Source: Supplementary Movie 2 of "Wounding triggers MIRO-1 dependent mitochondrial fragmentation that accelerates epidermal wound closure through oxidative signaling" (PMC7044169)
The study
The authors wound the skin (epidermis) of living adult C. elegans with a laser or a needle, film the mitochondria inside the epidermis, and test what mitochondrial shape and its regulators do in wound repair.

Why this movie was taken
It is part of the basic description of the response to wounding, here with a Micropoint UV laser; other movies use a femtosecond laser. No mutation or drug treatment is stated. Green is mito::GFP, a GFP carrying a mitochondrial matrix targeting sequence, expressed in the adult epidermis from the col-19 promoter (juEx4796). Single panel, spinning disk confocal, one image every 2 s. The printed clock (min:s) runs from 00:00 to 02:08. The film covers the time before and after wounding; the exact moment and position of the laser hit are not stated. Scale bar 10 µm.

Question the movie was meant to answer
Does the shape or arrangement of epidermal mitochondria change after a UV laser wound, and if so, how soon, where and in what way?

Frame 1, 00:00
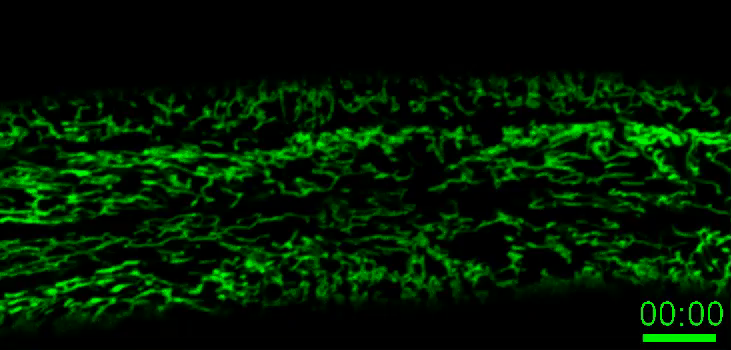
The adult worm's skin is made largely of hyp7, a giant syncytium that secretes the cuticle and is sealed beneath it. With few internal membrane boundaries, a puncture threatens a very large shared cytoplasm. Earlier work in this tissue showed that wounding triggers a rapid rise in epidermal Ca2+, a burst of mitochondrial superoxide and then closure by an actin ring, so mitochondria are plausible early responders. Their shape depends on the balance of fission (DRP-1) and fusion (FZO-1, EAT-3), on cytoskeletal anchoring and on swelling. Matrix-targeted GFP outlines that shape but does not measure Ca2+, superoxide or membrane potential. The UV hit will test whether the network changes, how quickly, and how far from the damage.

At 00:00 the epidermis looks intact: its mitochondria are mostly thin, often branched tubules, with no focus of round fragments. In the central strip and in the close-up many run along the body axis, probably guided by the cytoskeleton and the flattened cytoplasm, whereas toward the flanks they are shorter and more randomly oriented. Mitochondria-poor gaps already exist, probably where nuclei, other organelles or neighbouring tissue occupy the space, so a gap alone will not identify the wound. This is the baseline, most likely before the hit.

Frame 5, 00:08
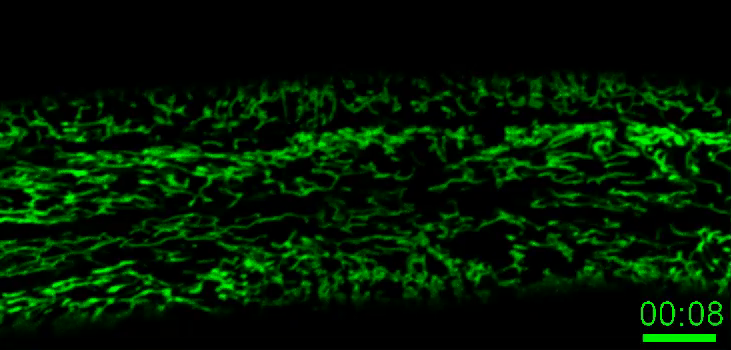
The epidermal mitochondria hold their arrangement over these 8 s: the same branches, loops and mitochondria-poor gaps persist, and I see no tubule clearly dividing, fusing or rounding up. No new hole, loss of matrix GFP or cluster of fragments marks a wound, so the syncytium still looks unwounded, although a hit too recent or too small to alter the matrix signal cannot be excluded.

This stillness, with tissue displaced by less than half a micrometre, suggests that hyp7's mitochondria are held in place, probably by cytoskeletal attachments and the thin, crowded cytoplasm, and that ordinary remodelling is slow compared with the 2 s sampling. It also shows that the imaging light has not visibly fragmented the network so far. Any abrupt, localised breakup later would therefore stand out against this background and be hard to attribute to normal fission and fusion.

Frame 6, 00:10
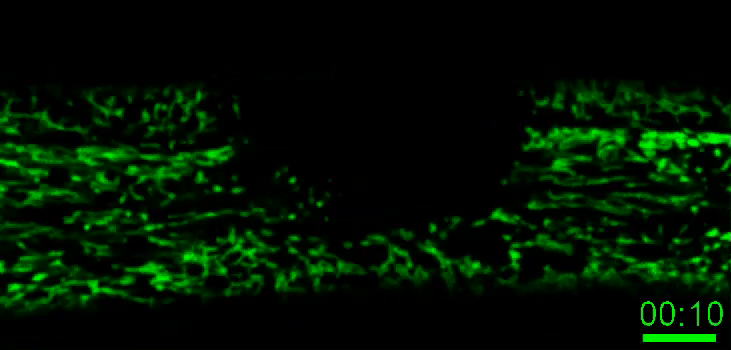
The UV hit almost certainly fell in these 2 s: hyp7 abruptly loses matrix GFP across a stretch about 40 µm long at one flank, narrowing past the midline, while mitochondria along the opposite flank remain. Normal fission or transport could not clear such an area this fast. The laser probably destroyed or bleached the mitochondria there, or the punctured skin buckled out of the focal plane, so the dark area need not equal the hole in the membrane.

The more informative change is in the surviving network. At the margin, isolated round or short mitochondria now lie where branched tubules ran, and one long tubule has become a broken, beaded line along its former path. Breakup is not confined to the margin: on one side a branched cluster some 20-30 µm away has already become separate puncta, while many tubules in between stay long. Distance therefore does not set the first response. Rapid breakup in place could follow from Ca2+ influx, osmotic swelling or direct laser damage. DRP-1 cannot be judged here, but other work found that wound-induced fragmentation in this tissue needs cytosolic Ca2+ and MIRO-1 rather than DRP-1 (PMC7855202).

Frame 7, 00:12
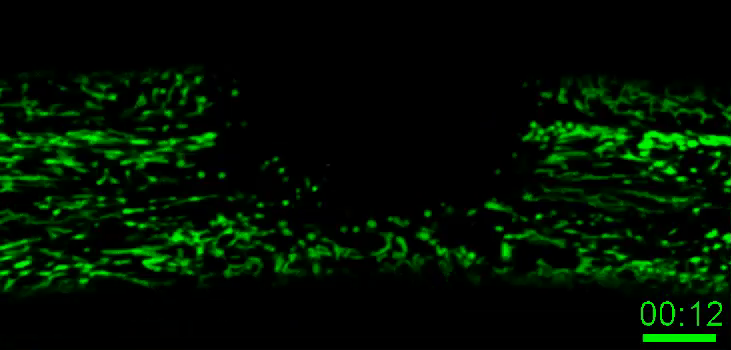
Around the wound, hyp7's mitochondria keep breaking up and rounding within 2 s. At the dark area's margins, the irregular fragments of 00:10 are now more discrete spheres. In the surviving strip along the opposite flank, parts of the branched network give way to separate round bodies between remaining curved tubules. On one side, a thick longitudinal bundle ending at the wound now looks like a row of beads. Because the beads keep the bundle's alignment, the mitochondria probably pinch or swell in place rather than being carried there. Ca2+ entry or osmotic stress could drive this, and ordinary DRP-1 fission would have to be unusually fast.

Farther away, many mitochondria remain elongated, so the response is patchy. On the other side the whole tissue shifts about 2 µm toward the wounded flank, and a band along the middle of the body also slides about 3 µm away from the wound while both flanks move less than 1 µm that way. This shear is more than a body bend. The middle band is probably the lateral epidermis, which lacks the hemidesmosomes that tie the dorsal and ventral skin to muscle and cuticle (PMC10010689), so it may slide more freely. The dark area shows no refilling, which does not distinguish destroyed from bleached or displaced mitochondria.

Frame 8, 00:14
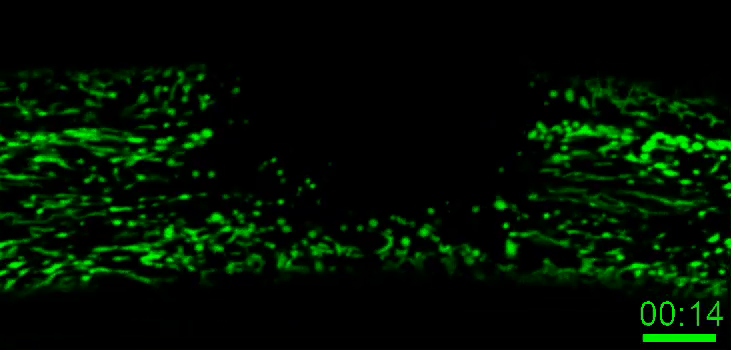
Fragmentation in hyp7 continues, most clearly around the wound. In the surviving strip, a curved tubule that was still continuous at 00:12 is now a sphere and short pieces along its former path, while the curved tubule beside it stays whole, again suggesting breakup and rounding in place. Farther along the body on the same side as the sliding band, many mitochondria keep their axial alignment, but one Y-shaped mitochondrion is coming apart into pieces, so breakup reaches this region too. A signal spreading from the wound, such as Ca2+, could contribute, but so could direct laser damage, and neighbouring tubules clearly differ in susceptibility.

The mid-body band on that side slides nearly another 2 µm away from the wound while both flanks there stay within about 0.3 µm. On the other side the skin of the wounded flank moves about 1 µm away and the middle hardly moves. Still flanks argue against simple lengthening of the body; the lateral skin seems to be pulled or to recoil past better-anchored skin over the muscles, though the source of the force is not visible. The dark area is not refilling, and closure is not yet visible.

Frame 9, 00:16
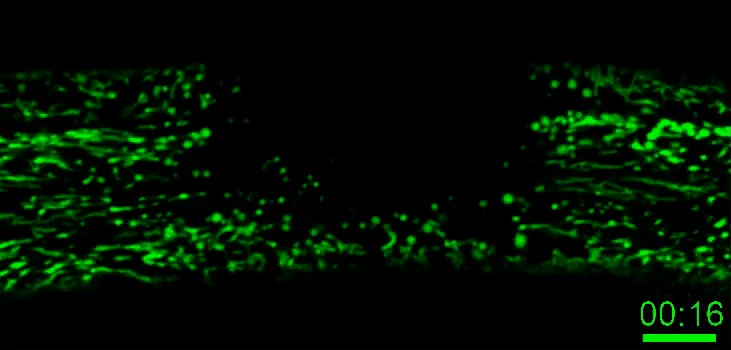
Breakup in hyp7 continues beside the wound over these 2 s but adds little farther out. On both sides of the dark area more short pieces separate and round up; at the wounded flank, pieces that were angular at 00:14 are now discrete spheres. Farther along the body, long axial tubules and a branched, looped group keep their shapes once tissue movement is allowed for, and I see no convincing new breaks there. In the surviving strip one curved mitochondrion is still whole next to the sphere left by its neighbour, so adjacent mitochondria break at different times. Most visible remodelling so far came within seconds of the hit, which fits direct damage or a fast Ca2+ or osmotic trigger.

The skin on one side moves about 1-2 µm, mainly sideways toward the wounded flank, while on the other side both the flanks and the mid-body band pause. That asymmetry points to body bending rather than wound-edge recoil. The dark area remains unfilled, with no evident inward migration of mitochondria. The actin ring is not labelled, so closure cannot be judged directly.

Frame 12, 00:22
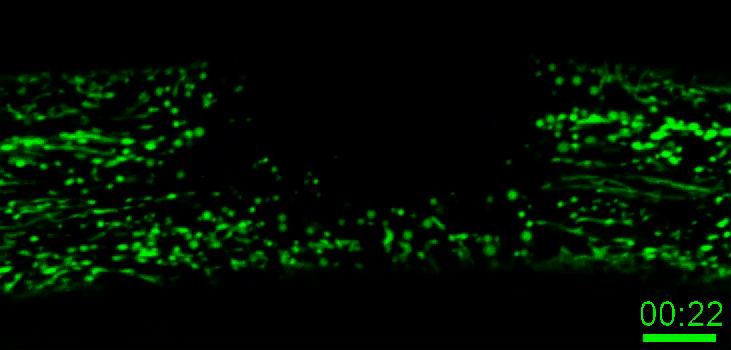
Breakup in hyp7 now takes tubules that had so far held out. Roughly 5-20 µm from the dark margin, a long axial tubule that is continuous at 00:16 and 00:18 has become a line of short segments by 00:22, and an arched one has shortened to a rounded body with a separate fragment beside it. The pieces stay in line, so this again looks like pinching or rounding in place. Near the wound the bundle and surviving strip become more beaded too, while fainter axial tubules on both sides remain long.

The delay of some 10 s is not simply distance, because mitochondria beyond these on the same side were already puncta at 00:10. Slower collapse of thin or less exposed tubules, whether under Ca2+, osmotic stress or injury, explains it at least as well as a spreading signal. On the other side the mid-body band again slides 2-2.5 µm away from the wound, with the flanks still; the side where the tubule broke moves only about 0.3-1 µm. The break therefore does not coincide with the strongest displacement. The dark area is not refilling.

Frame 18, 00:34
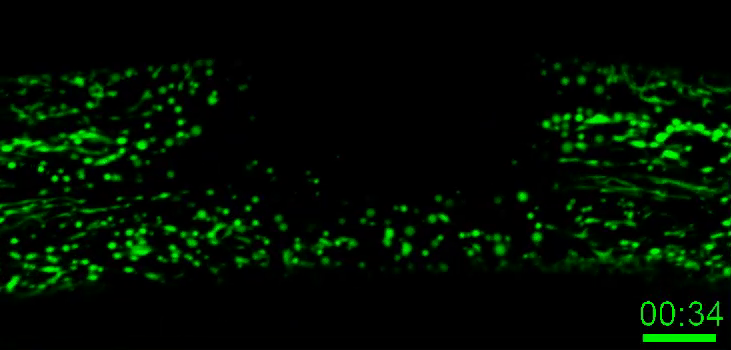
Mitochondrial breakup in hyp7 continues more slowly over these 12 s, mostly as the rounding of pieces already formed. About 20 µm or more from the dark margin, near the flank, a crowded group of short, overlapping tubules resolves into more separate round bodies. In the surviving strip, a short curved mitochondrion becomes more beaded. Nearby fine axial tubules stay long, while a thick arched bundle keeps its arch but is increasingly a chain of beads, so distance alone does not set the outcome. Calibre or depth may matter too, as might uneven exposure to Ca2+ or osmotic stress. Slow rounding also fits swelling or lost cytoskeletal tension, so it need not mean new fission.

The mid-body band on one side slides a further 1-2.5 µm away from the wound, bringing its total since 00:12 to about 6 µm, while the flanks beside it have shifted by only about 1 µm or less. The other side moves about 1 µm away across its whole width. Mitochondria in the band are therefore carried away from the wound, not into it, with the tissue or the cytoplasm around them. The fragments mostly keep their neighbours, with no clear sign of re-fusion. At about 24 s after the hit, neither the network nor the lost signal has visibly recovered.

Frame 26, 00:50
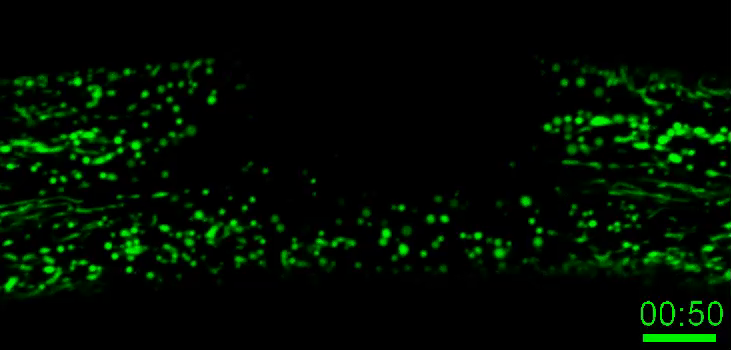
Hyp7 has passed its fast phase of breakup: over these 16 s its mitochondria mainly finish rounding. Beyond the dark margin, short, irregular or touching pieces beside the fine axial tubules become more distinct spheres, mostly by about 00:42, and a stout piece beneath the arched bead chain becomes more compact. The pieces keep their neighbours, so slow shape relaxation or swelling explains this better than transport; some final separations may also occur.

Most fine axial tubules remain long within a few micrometres of these spheres, although the strand just above them is already a row of aligned segments. That contrast argues against a purely distance-graded trigger. On one side the fine tubules lie in the mid-body band that slid about 6 µm, so they are not simply better anchored, and being stretched did not break them. They run close to the midline of the visible body, so they may belong to the separate seam syncytium, where col-19 can also be active; without a boundary marker this is a guess.

The two sides separate by only about another 0.5 µm, so the sliding has nearly stopped. Some 40 s after the hit, there is no clear re-fusion, refilling or inward movement that would indicate repair.

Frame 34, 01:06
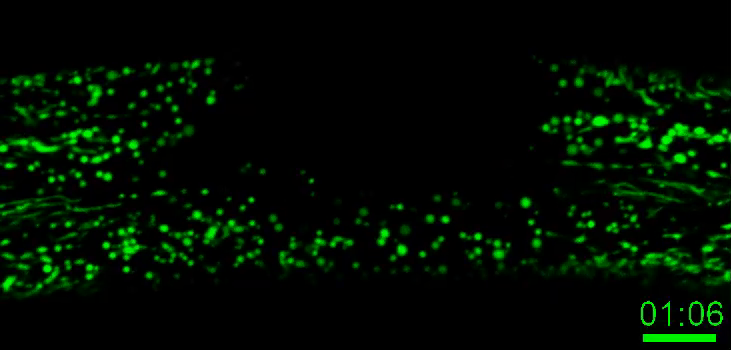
Hyp7 has reached a near-steady fragmented state: over these 16 s its mitochondria neither break up in large numbers nor rejoin. Only slow compaction continues. A few elongated pieces below the axial bundle on one side become round beads, while on the other side the stout body beneath the arched bead chain rounds further. A neighbouring oblong piece gradually becomes triangular, which could reflect compaction, contact with adjacent fragments or overlap, so I would not call it fusion.

Most fine axial tubules stay long, and the segmented strand just above them keeps its pieces in line, with faint bridges between some of them.

The two sides now separate by only a few tenths of a micrometre, so stretching has nearly stopped. The fragments persist without it, so continuing stretch is not needed to maintain them. Fragments hardly move and the dark area does not refill about 56 s after the hit; recruitment of mitochondria to the wound is not evident.

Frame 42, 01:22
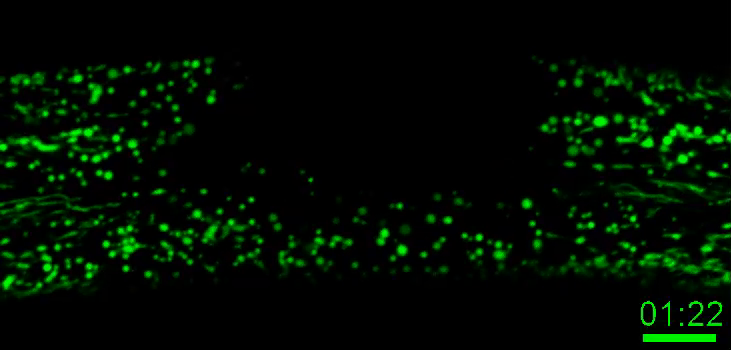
Hyp7 remains in its fragmented state, with only slow, local change over these 16 s. The clearest is in the strand just above the fine axial bundle on one side. Two stretched pieces still joined by a faint bridge at 01:06 become shorter, and the bridge fades until they stand apart along the same line. This suggests late pinching or retraction of a thin connection, although matrix GFP cannot show whether the outer membranes have separated. Next to them the opposite happens: two aligned segments with a dim gap between them become one continuous bar by about 01:22. That could be a local rejoining of matrices, or two lobes of one mitochondrion evening out; it is a single case and not network recovery.

The fine bundle beneath stays tubular and its loop persists, though one arm dims, probably from a small focus shift. Neighbouring mitochondria therefore still differ in susceptibility more than a minute after the hit.

The tissue barely moves, so these late changes do not need ongoing stretch. Most spheres keep their places and sizes, with no wave of new breakup or movement into the dark area; about 72 s after the hit, network recovery has not visibly begun.

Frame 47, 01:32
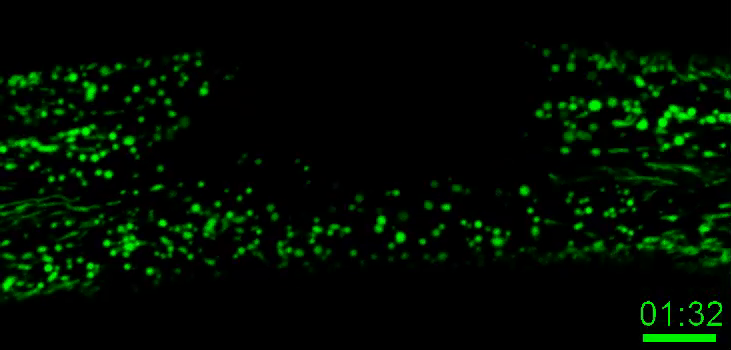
Hyp7's mitochondria stay fragmented and almost motionless for 8 s, then the tissue shifts abruptly between 01:30 and 01:32. The surviving strip and the skin on one side of the wound move about 1.5-2.5 µm toward the wounded flank. The far part of the other side hardly moves, although its skin near the dark margin shifts by roughly 1 µm. This uneven displacement suggests body bending, probably from muscle contraction, rather than closure: the dark area's two ends do not draw together.

Within the shifted skin, spheres, the arched bead chain and the aligned segments keep their order and nearly all their shapes. The fragments therefore move with the tissue, as expected if the cytoplasm or cytoskeleton still holds them. Parts of the fine axial bundle dim while another part becomes clearer nearer the wound, most likely because the bend changes the focal depth. About 82 s after the hit, I see no convincing new fission, re-fusion or refilling.

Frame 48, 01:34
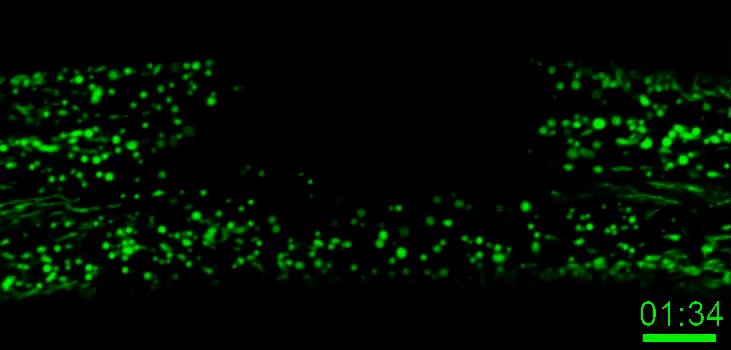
The body bend of the previous 2 s largely reverses. The surviving strip and the skin on one side of the wound move about 2-2.5 µm back away from the wounded flank, while the far part of the other side stays nearly still. This there-and-back movement supports a brief twitch and relaxation of the body-wall muscle beneath hyp7, rather than wound contraction. Both ends of the dark area shift slightly in the same direction along the body, so it barely narrows.

The twitch also works as a small mechanical test. The arched bead chain, the aligned segments, the sphere clusters and the fine axial tubules return with their order and spacing almost unchanged, so the fragments still seem to be held by the surrounding cytoplasm or cytoskeleton. One short piece looks more two-lobed, but that is too slight to call fission. A quick bend therefore does not visibly fragment the remaining tubules, which weakens tension alone as a cause. About 84 s after the hit, there is still no clear re-fusion or refilling.

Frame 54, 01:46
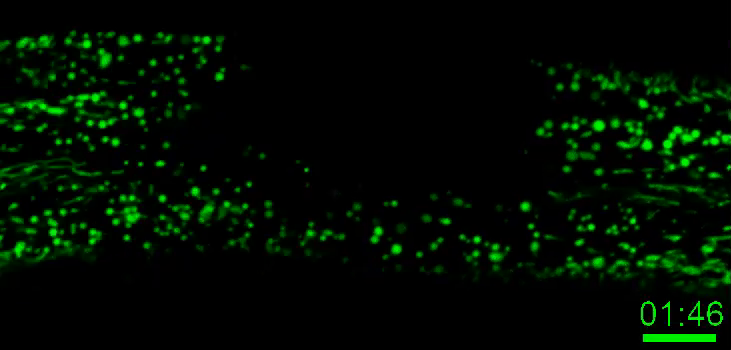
Hyp7's mitochondria stay fragmented and nearly still for 10 s, apart from a half-micrometre twitch at 01:38 on the side that moved before, which reverses by 01:40. Between 01:44 and 01:46 the body then bends more strongly, this time on the opposite side of the wound. There the skin swings about 4-4.5 µm toward the wounded flank, the displacement shrinks along the surviving strip, and the side of the first twitch hardly moves. The near edge of the dark area advances about 1 µm at the wounded flank, while mitochondria in the opposite strip shift slightly the other way. This fits body-wall muscle shortening the wounded flank; the slight narrowing is therefore probably passive and is poor evidence for closure. The two sides bend independently, with the wounded region acting as the hinge.

The fine axial bundle keeps its kinked tubules through the bend, and the nearby sphere cluster keeps its arrangement, again suggesting they are held within the tissue. Some mitochondria along the opposite edge fade, most likely because that skin tilts out of focus. About 96 s after the hit, hyp7 shows no convincing new fission, re-fusion or refilling of the dark area.

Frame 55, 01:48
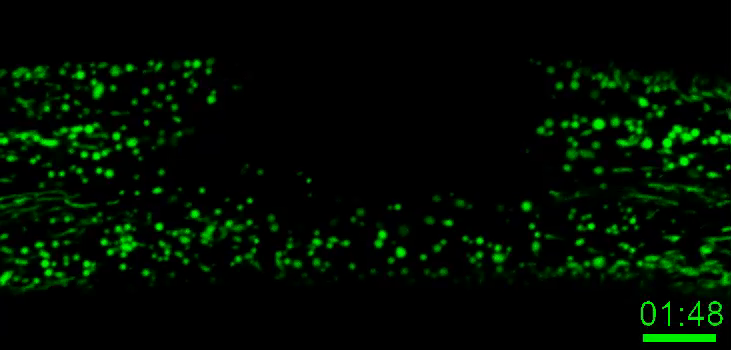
Hyp7 swings back as the second body bend relaxes. On the side that moved before, the skin shifts about 4 µm away from the wounded flank. The displacement fades along the surviving strip, and the other side stays still. The dark area's near edge retreats by about 1 µm at the wounded flank, undoing the narrowing seen at 01:46. That supports passive deformation, probably by a body-wall muscle twitch, rather than wound closure.

Mitochondria along the opposite edge, which had faded, are visible again next to the strip. Their dimming was therefore due to tilt out of focus, not loss of matrix GFP. The fine axial tubules keep their kink and loop, and the sphere cluster and its neighbours return in the same order, so even this larger bend neither breaks the remaining tubules nor scatters the fragments. This adds to the case against brief tension alone as the cause of breakup. About 98 s after the hit, there is still no convincing re-fusion, new fission or refilling.

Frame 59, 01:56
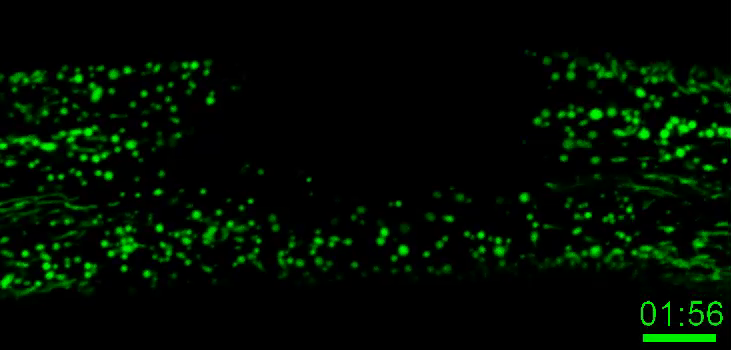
Hyp7's mitochondria stay fragmented and almost still until about 01:52. The body then begins a third bend, now on the other side of the wound, the side of the arched bead chain that also moved in the first twitch. It starts with a slight shift at 01:54 and gains most of its movement by 01:56. The skin there moves about 1.3-1.7 µm toward the wounded flank, the surviving strip moves less with distance, and the side of the second bend barely moves. This is smaller than the previous bend and probably another body-wall muscle contraction. The dark area's edge on the moving side advances only a few tenths of a micrometre along the body, too little to indicate closure.

The arched bead chain, sphere clusters, short axial pieces and fine tubules travel together with their shapes and spacing preserved. That adds to the evidence that the fragments are held in the tissue, and that rounded and tubular mitochondria can persist side by side. About 106 s after the hit, hyp7 shows no convincing new fission, re-fusion or movement of mitochondria into the dark area.

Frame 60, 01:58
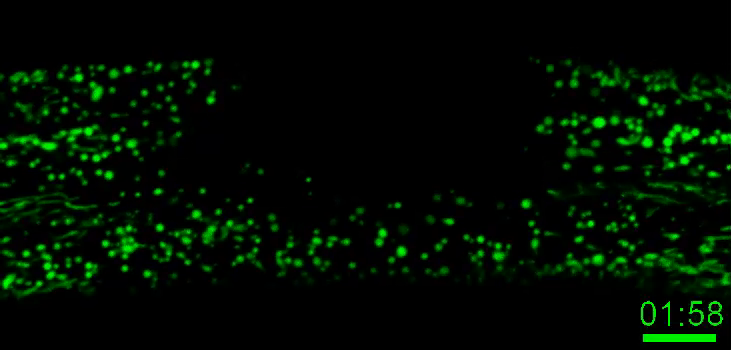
Hyp7's third bend is now relaxing, with no visible change in mitochondrial form. On the side that had moved, the skin returns about 1.1-1.3 µm away from the wounded flank, recovering most of the previous displacement. The movement fades along the surviving strip, and the other side stays still. The dark area's near edge also retreats a few tenths of a micrometre along the body. A third there-and-back cycle of this kind fits repeated body-wall muscle twitches and again argues that the small edge advances are passive, not closure.

The arched bead chain, sphere clusters and short axial pieces travel back in the same order and with the same shapes, so they still behave as if held in the cytoplasm. The fine axial tubules stay elongated; slight changes in how clearly their wound-side ends show probably reflect depth. About 108 s after the hit, hyp7 shows no convincing new fission, re-fusion or refilling.

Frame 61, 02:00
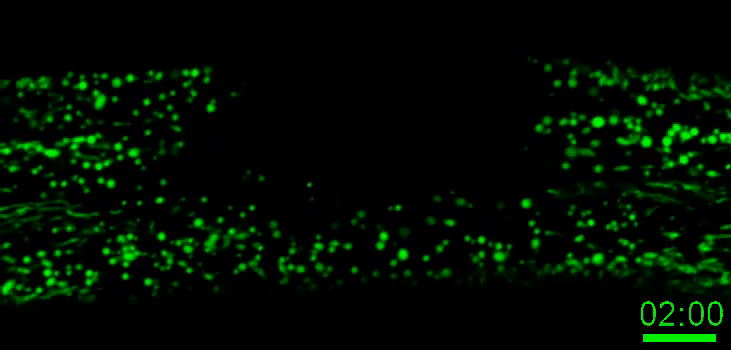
Hyp7's mitochondria keep their form while movement passes to the other side of the wound. The side that made the third bend, with the arched bead chain, is now still. The opposite side, with the kinked fine tubules, shifts about 1.0-1.2 µm away from the wounded flank. Movement falls to about 0.4 µm midway along the surviving strip and to almost nothing beyond it. This is therefore not the tail of the third bend's relaxation but a separate small bend in the opposite direction, perhaps a contraction of muscle on the opposite flank, though muscle is not labelled. The dark area's edge on the moving side shifts by only about 0.1-0.4 µm along the body, as expected if this side is pivoting, so it gives no evidence of closure.

The sphere clusters, bead chains and kinked fine tubules travel together with their spacing intact, still apparently held in the cytoplasm. About 110 s after the hit, I see no convincing new fission, re-fusion or refilling.

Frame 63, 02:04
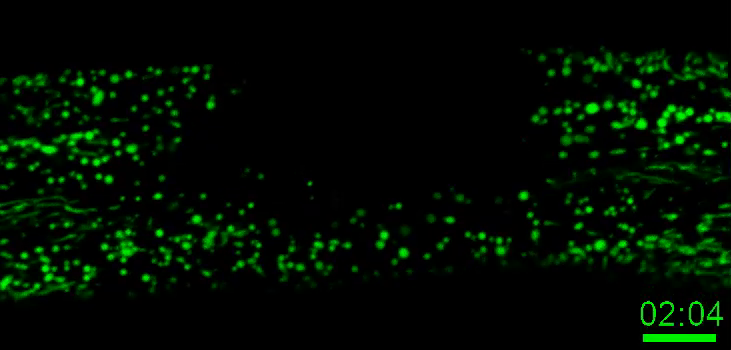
Hyp7 is carried through further bending with its mitochondria unchanged in form. By 02:02 the side with the kinked fine tubules has moved back about 0.7 µm toward the wounded flank, reversing most of its previous shift. By 02:04 the side with the arched bead chain jumps about 2-3 µm toward that flank, more with distance from the wound, while mid-strip barely moves and the fine-tubule side shifts by only about 0.3 µm. On the jumping side, mitochondria near the wounded flank also move roughly 0.8-1 µm along the body toward the dark area, but those near the opposite edge move only 0.1-0.3 µm. This rotation fits a body bend, probably from muscle shortening the wounded flank, so the advance of the dark area's edge, about a micrometre at most, is again poor evidence for closure.

Sphere clusters, the arched bead chain and the fine tubules keep their shapes and order. Dimming along the strip's outer edge probably reflects tilt. About 114 s after the hit, I see no convincing new fission, re-fusion or refilling.

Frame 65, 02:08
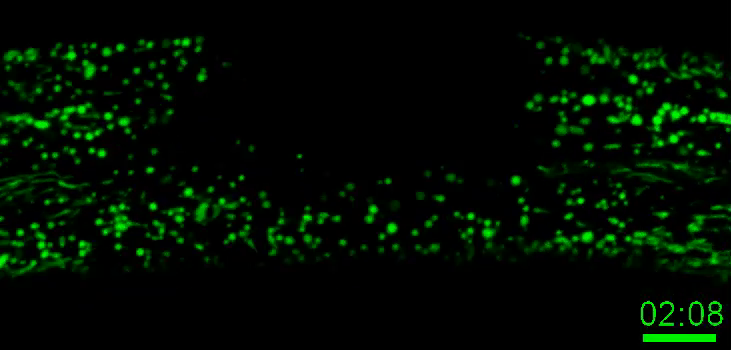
Hyp7 ends the film, about 118 s after the hit, with its mitochondria still fragmented, while the body unbends and shifts as a whole. The side with the kinked fine tubules, nearly still at 02:04, moves about 3.5 µm toward the wounded flank, mostly after 02:06. Mid-strip moves nearly as far, but in two steps; the other side shifts only about 1.2 µm near the margin, by 02:06. The dark area widens by roughly 0.5 µm at the wounded flank while the opposite edge shortens, undoing the slight narrowing at 02:04, so that was passive bending rather than closure.

The sphere cluster, kinked fine tubules and bead chains keep their order. Faint mitochondria reappearing along the opposite edge probably reflect tilt or roll, not new network.

Overall, mitochondria fragmented within seconds both at the margin and in patches 20-30 µm away, other tubules followed over tens of seconds, and the spheres persisted with no network recovery or refilling. A Ca2+ or osmotic trigger remains plausible, but this film cannot separate it from injury or test whether fragmentation aids repair.

